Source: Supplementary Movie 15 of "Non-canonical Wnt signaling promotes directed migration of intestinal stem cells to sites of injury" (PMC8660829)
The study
The authors film intestinal stem cells (ISCs) in dissected, living midguts of adult female Drosophila, after gut infection or a local laser wound, and test which signalling proteins affect the cells' behaviour.

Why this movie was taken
It is one of two laser-wound movies with a gene knocked down in ISCs. From the order in the text this one should be RNAi against Otk, a cell-surface receptor (orthologue of mammalian PTK7); the other is Dsh. The movie's own description was not available, so this is inferred. In the matching control movies, ISCs express a cytoplasmic fluorescent protein, shown here in grey. A wound about 30 µm across is made in the posterior midgut with a two-photon laser, and the gut is imaged on the same microscope every 10 min. Single panel; clock is hours:minutes:seconds, with usable frames from 00:50:00 to 02:50:00. In the control ablation movie the laser was fired just before the second time point; not confirmed here. No scale bar; the control movies are 137 µm wide, unconfirmed for this one.

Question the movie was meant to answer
How do the shape and position of Otk-depleted ISCs behave over time after a local laser wound?

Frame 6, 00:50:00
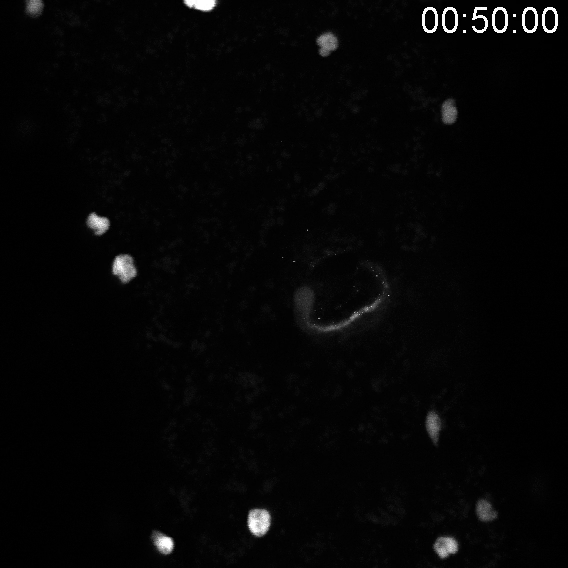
The intestinal stem cells (ISCs) of the adult fly midgut sit singly or in small groups at the base of the epithelium, between large absorptive enterocytes and the basement membrane with its overlying visceral muscle. They divide to replace lost enterocytes and enteroendocrine cells, and damage signals speed this up. Progenitors also become motile in damaged midguts (PMC9578704), which would let scattered stem cells reach injured tissue. Otk is a transmembrane Wnt co-receptor that associates with Frizzled. Its vertebrate orthologue PTK7 works with Dsh in planar polarity and cell migration, but flies lacking Otk show no planar polarity defect in wings or eyes (PMC4091708), so a role in ISC movement cannot be assumed. If this is the Otk knockdown, the movie asks whether ISCs without it can still reshape and travel toward a wound.

The wound is already present: it was absent at 00:00 and open at 00:10. It is now a dark opening with a bright lower rim and a faint, speckled upper margin, about 23 µm across between outer edges if the control scale applies. The arc is probably autofluorescent damaged tissue. The dim, swollen body at one end lies where a labelled ISC sat before the wound, and is about as bright, so it is probably that cell, injured. About eleven other labelled cells surround the wound, none at its edge; unlabelled enterocytes fill the space between. Most ISCs are compact, rounded or lobed and lack long protrusions. One below the wound is spindle-shaped, tapering away from it, but it had this taper before wounding, so nothing yet shows a polarised response to damage.

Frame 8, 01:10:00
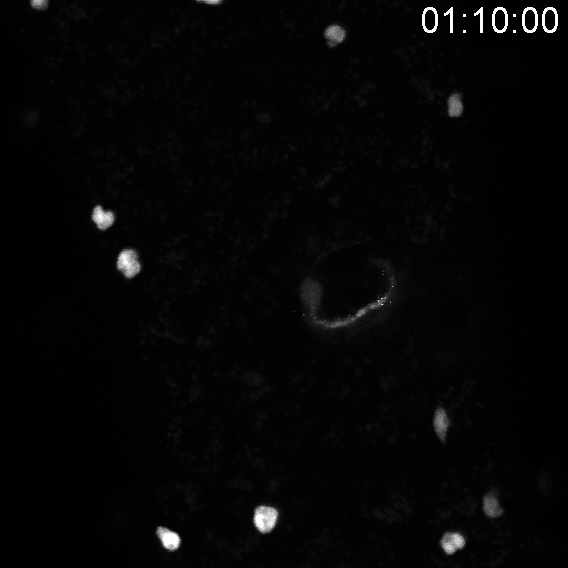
The Otk-depleted ISCs (if that is the knockdown) keep their places in the epithelium over these 20 minutes, with no sign of recruitment to the wound. Every cell shifts in nearly the same direction as the wound rim, by about 1.6–2.9 µm on the assumed scale, so much of the motion is the whole gut being carried along, probably by muscle tone or settling of the explant. The surrounding enterocytes, traced by their faint granular autofluorescence, also spread outward: about 30 µm from the wound on its upper, left and lower sides they move 0.6–1 µm away from its bright rim, but only 0.2–0.5 µm at 50 µm. Such a wound-centred pattern does not fit uniform stretch of the gut. It probably reflects swelling or retraction of damaged enterocytes, and the ISCs ride with their neighbours instead of crawling.

The ISCs are not completely inert: the pair to the left of the wound remodel their outlines, the lower one becoming more clearly two-lobed and the upper one more notched. These are probably small, blunt cortical changes, although a slight focus change could contribute. Neither cell extends a process toward the damage, and the spindle-shaped ISC keeps its form and orientation.

The wound stays open at about the same size, and its dim swollen body persists without spreading, giving no sign of closure yet.

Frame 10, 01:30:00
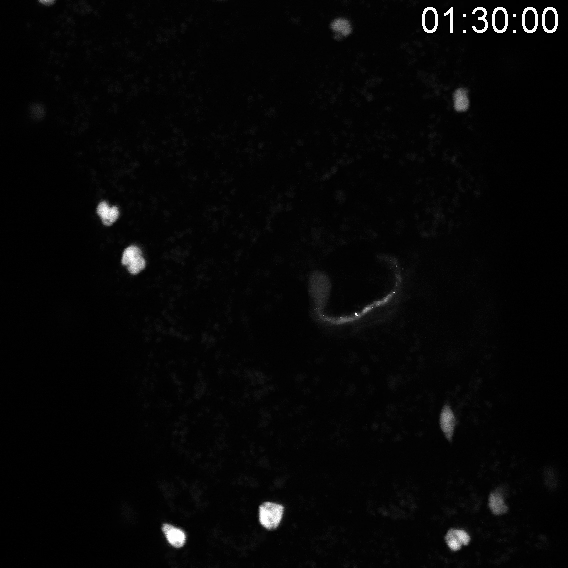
The Otk-depleted ISCs (if that is the knockdown) still mount no visible directed response to the wound. Labelled cells and damaged tissue move together again, by about 1.5–2.5 µm on the assumed scale. Drift does not hide an approach: the wound's near edge shifts slightly farther than the pair of ISCs to its left, leaving their gap unchanged or marginally wider, and the ISCs stay within about 0.4 µm of the enterocytes around them.

The lower ISC of that pair becomes a more continuous oval by 01:20 and stays compact, with only a small notch, so its earlier two-lobed shape was not the start of a protrusion or a division. Its upper neighbour remains heart-shaped. These cells probably still deform their cortex, without stabilising a leading edge. The spindle-shaped ISC keeps its form and axis.

The wound remains open, its dim swollen body persists without clear growth, and its upper margin fades, probably by a change of depth. The surrounding enterocytes move away from the bright rim by another 0.4–0.9 µm, the opposite of closure.

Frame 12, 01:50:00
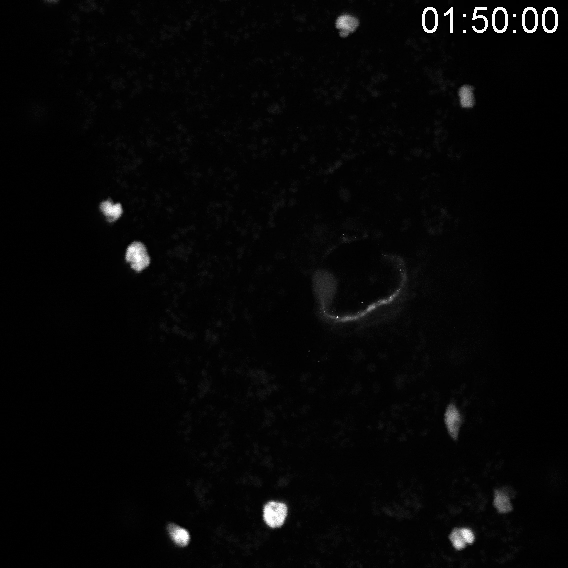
The Otk-depleted ISCs (if that is the knockdown) are still not recruited to the wound. The pair to its left moves about 1.2 µm along with the wound edge on the assumed scale, so the gap between them barely changes, and none of the other labelled cells advances independently of the drifting tissue.

The ISCs remain compact. The upper cell of the pair keeps its notch, the lower one stays oval, and the spindle-shaped ISC looks slightly broader on one side but keeps its axis. At 01:50 the ISC nearest the top brightens abruptly and its small lobe becomes clearer again, as two dim cells elsewhere and the tail of the lower-left ISC fade. The imaging plane has therefore probably shifted in depth, and these differences cannot be read as protrusions.

The damaged tissue regains the faint, speckled upper margin that was visible at 00:50 and had nearly faded by 01:40, so this is the same rim coming back into focus, not new rim. The opening has not contracted. Its dim swollen body has broadened from about 5.3 to 5.8 µm, a step already present at 01:40, before the depth change; if it is an injured ISC, that cell is probably swelling.

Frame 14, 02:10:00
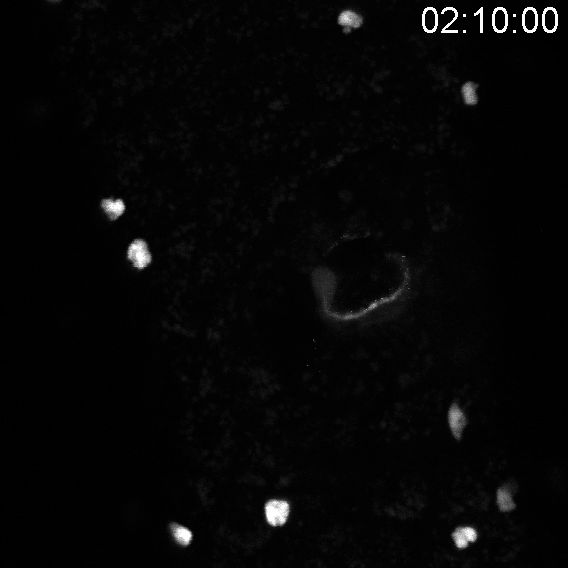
The Otk-depleted ISCs (if that is the knockdown) remain stationary relative to their tissue. Most labelled cells drift together by about 0.6–1.3 µm on the assumed scale. The left-hand pair now lies roughly 0.5 µm nearer the dim swollen body, but mainly because that body lags behind the drift and is still broadening slightly, to about 6 µm. This reflects local deformation of damaged tissue, not stem-cell migration.

The ISCs keep small shape irregularities without building them into migratory processes. The uppermost cell's small lobe, on its wound-facing side, persists at 02:00 and 02:10 and looks more pinched, but does not clearly lengthen. It is probably a stubby cortical bulge rather than an advancing protrusion. The spindle-shaped ISC broadens a little more on the side away from the wound and keeps its axis, so it is not polarising toward the damage.

The wound has not contracted, and neither ISC arrival nor enterocyte closure is evident. The enterocytes above it still move away from the bright rim, by about 0.7–0.8 µm in these 20 minutes, while those at the left and below now move only 0.1–0.6 µm, so the outward spread has become lopsided.

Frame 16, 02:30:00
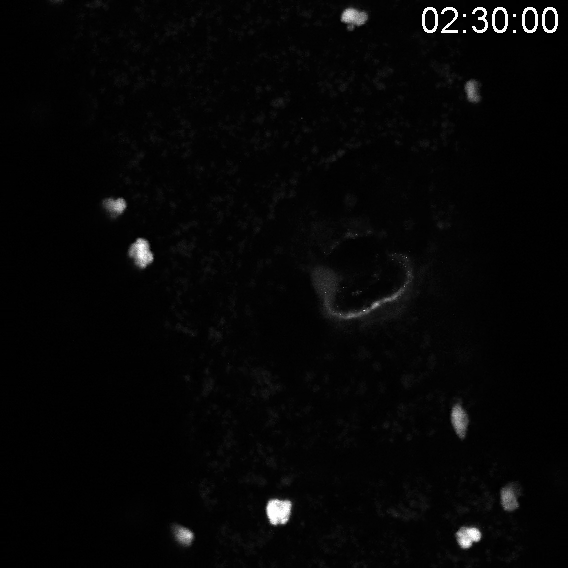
The Otk-depleted ISCs (if that is the knockdown) still show no movement toward the wound. The left-hand pair drifts about 0.7 µm on the assumed scale, while cells on the opposite side drift about 0.7–1 µm the same way. No ISC closes in on the wound by more than about 0.3 µm relative to the enterocytes around it, too little to separate from uneven movement of the tissue.

The lower ISC of the pair goes from a fairly smooth oval to a knobbly outline with several shallow lobes by 02:30. Over the same 20 minutes it dims slightly, its upper neighbour and the lower-left ISC dim by about 30%, and the ISC on the opposite flank dims by about 20%, while cells nearer the middle hold steady. The flanks of the gut are probably leaving the imaging plane, so the new outline may be a different slice through an unchanged cell as easily as cortical activity. Its lobes point in several directions, so no front is established. The uppermost cell's lobe stays stubby, and the spindle-shaped ISC keeps its width and axis.

The wound remains open. Its far rim moves about 0.6 µm with the rest of the bright rim, so the opening itself is not widening, while the dim body broadens to about 6.3 µm. Enterocytes above it move another 0.7–0.9 µm away, and closure is still not evident.

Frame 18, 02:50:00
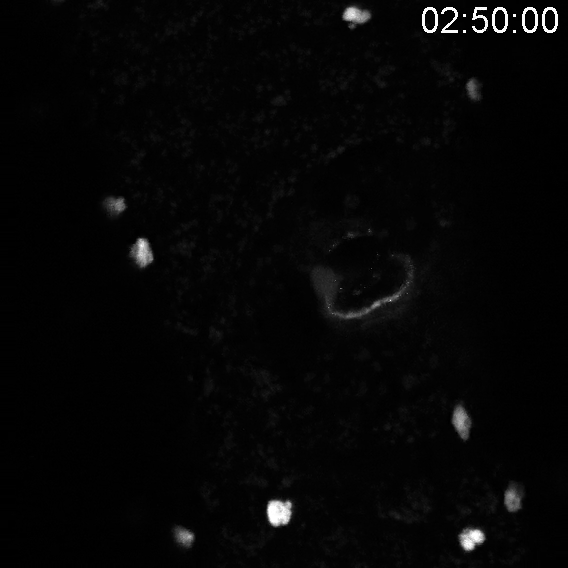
The Otk-depleted ISCs (if that is the knockdown) end the movie without having moved to the wound. Cells above it shift slightly upward, those below slightly downward, and most on the right drift 0.5–0.9 µm outward on the assumed scale, while the left-hand pair barely moves. Enterocytes above the wound move about 0.6–0.8 µm farther from its bright rim, and those to its left have almost stopped. The ISCs are carried with this spread, opposite to attraction toward the damage.

The lower ISC of the pair loses its knobbly outline and looks like a compact wedge, narrower at the top. It also dims by about 15%, while its upper neighbour, the lower-left ISC and the ISC at the upper right fade and shrink more. These flank cells are probably still leaving the imaging plane, so the wedge cannot be taken as a true change of form. No lobe matures into a process toward the wound. The ISCs nearer the middle keep their forms and brightness, and none visibly divides.

The wound persists without closure, its opening unchanged and its swollen body about 6.4 µm thick. Over these two hours no ISC shows sustained polarity or migration, consistent with Otk being needed for that response, though only the matched control can show this.

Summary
Intestinal stem cells (ISCs) sit at the base of the fly gut epithelium and replace lost enterocytes; protrusions and crawling could bring them to damage. Here the ISCs probably lack Otk, a Wnt co-receptor that associates with Frizzled (PMC4091708).

The wound appears between 00:00 and 00:10. At 00:50 about eleven compact ISCs surround it. It is open and about 23 µm across between outer edges (assumed scale), and the dim body at its edge probably is an ISC injured by the laser. Until about 02:10 the ISCs and wound drift together, while the surrounding enterocytes slowly spread outward from the wound. The upper cells of the field leave by drift, not by crawling.

The lower cell of the left pair is oval at 01:50, knobbly at 02:30 and a wedge at 02:50, but from 02:20 cells on the gut's flanks dim, so depth change may explain the later shapes. No lobe becomes a lasting process toward the wound, no division is seen, and the wound does not close.

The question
The ISCs hold their places: over two hours those that can be followed stay within about 1.4 µm of the enterocytes around them, no more than uneven tissue movement could produce. The lower cell of the left pair stays about 41 µm from the wound's near edge. The spindle-shaped ISC ends roughly 2 µm farther from the rim, and its taper, present before the wound, never turns toward it.

In the control ablation movie, several ISCs already carry processes at 00:50, and about four or five of some eighteen do at 01:30; none here does. The control wound also persists to 02:50, so failure to close cannot be credited to the knockdown.

The movie answers the descriptive question fairly clearly for these cells and two hours, but only partly overall. The knockdown and scale are inferred, thin processes could be missed, and one gut of each kind cannot establish Otk's role.

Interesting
Enterocytes spread away from the wound's bright rim by about 4–5 µm on its upper side and 2–3 µm at the left and below, at about 30 µm distance, but only about 2 µm at 50 µm. A granule-poor zone above the wound widens from roughly 16 to 20 µm, while the opening itself hardly changes. Uniform gut stretch would grow with distance, so damaged enterocytes may be swelling or flattening, or the tissue may bulge in depth. Confidence in the movement is high, in its cause low; an enterocyte membrane marker with z-stacks would separate these.

The dim body at the wound edge thickens from about 5.2 to 6.4 µm, mostly after 01:30. It lies where a labelled ISC sat before the wound, so it is probably that cell swelling, though the control wound has a similar dim body with no labelled cell evident there beforehand. Confidence in the broadening is high, in its identity moderate. A membrane marker and a dye for dead cells would test it.

These ISCs are already round before the wound (median length-to-width ratio about 1.3, against about 2 in the control ablation movie). Otk loss might reduce resting elongation, or this gut or region may differ. Confidence in the cause is low; unwounded knockdown and control guts from the same region would test it.

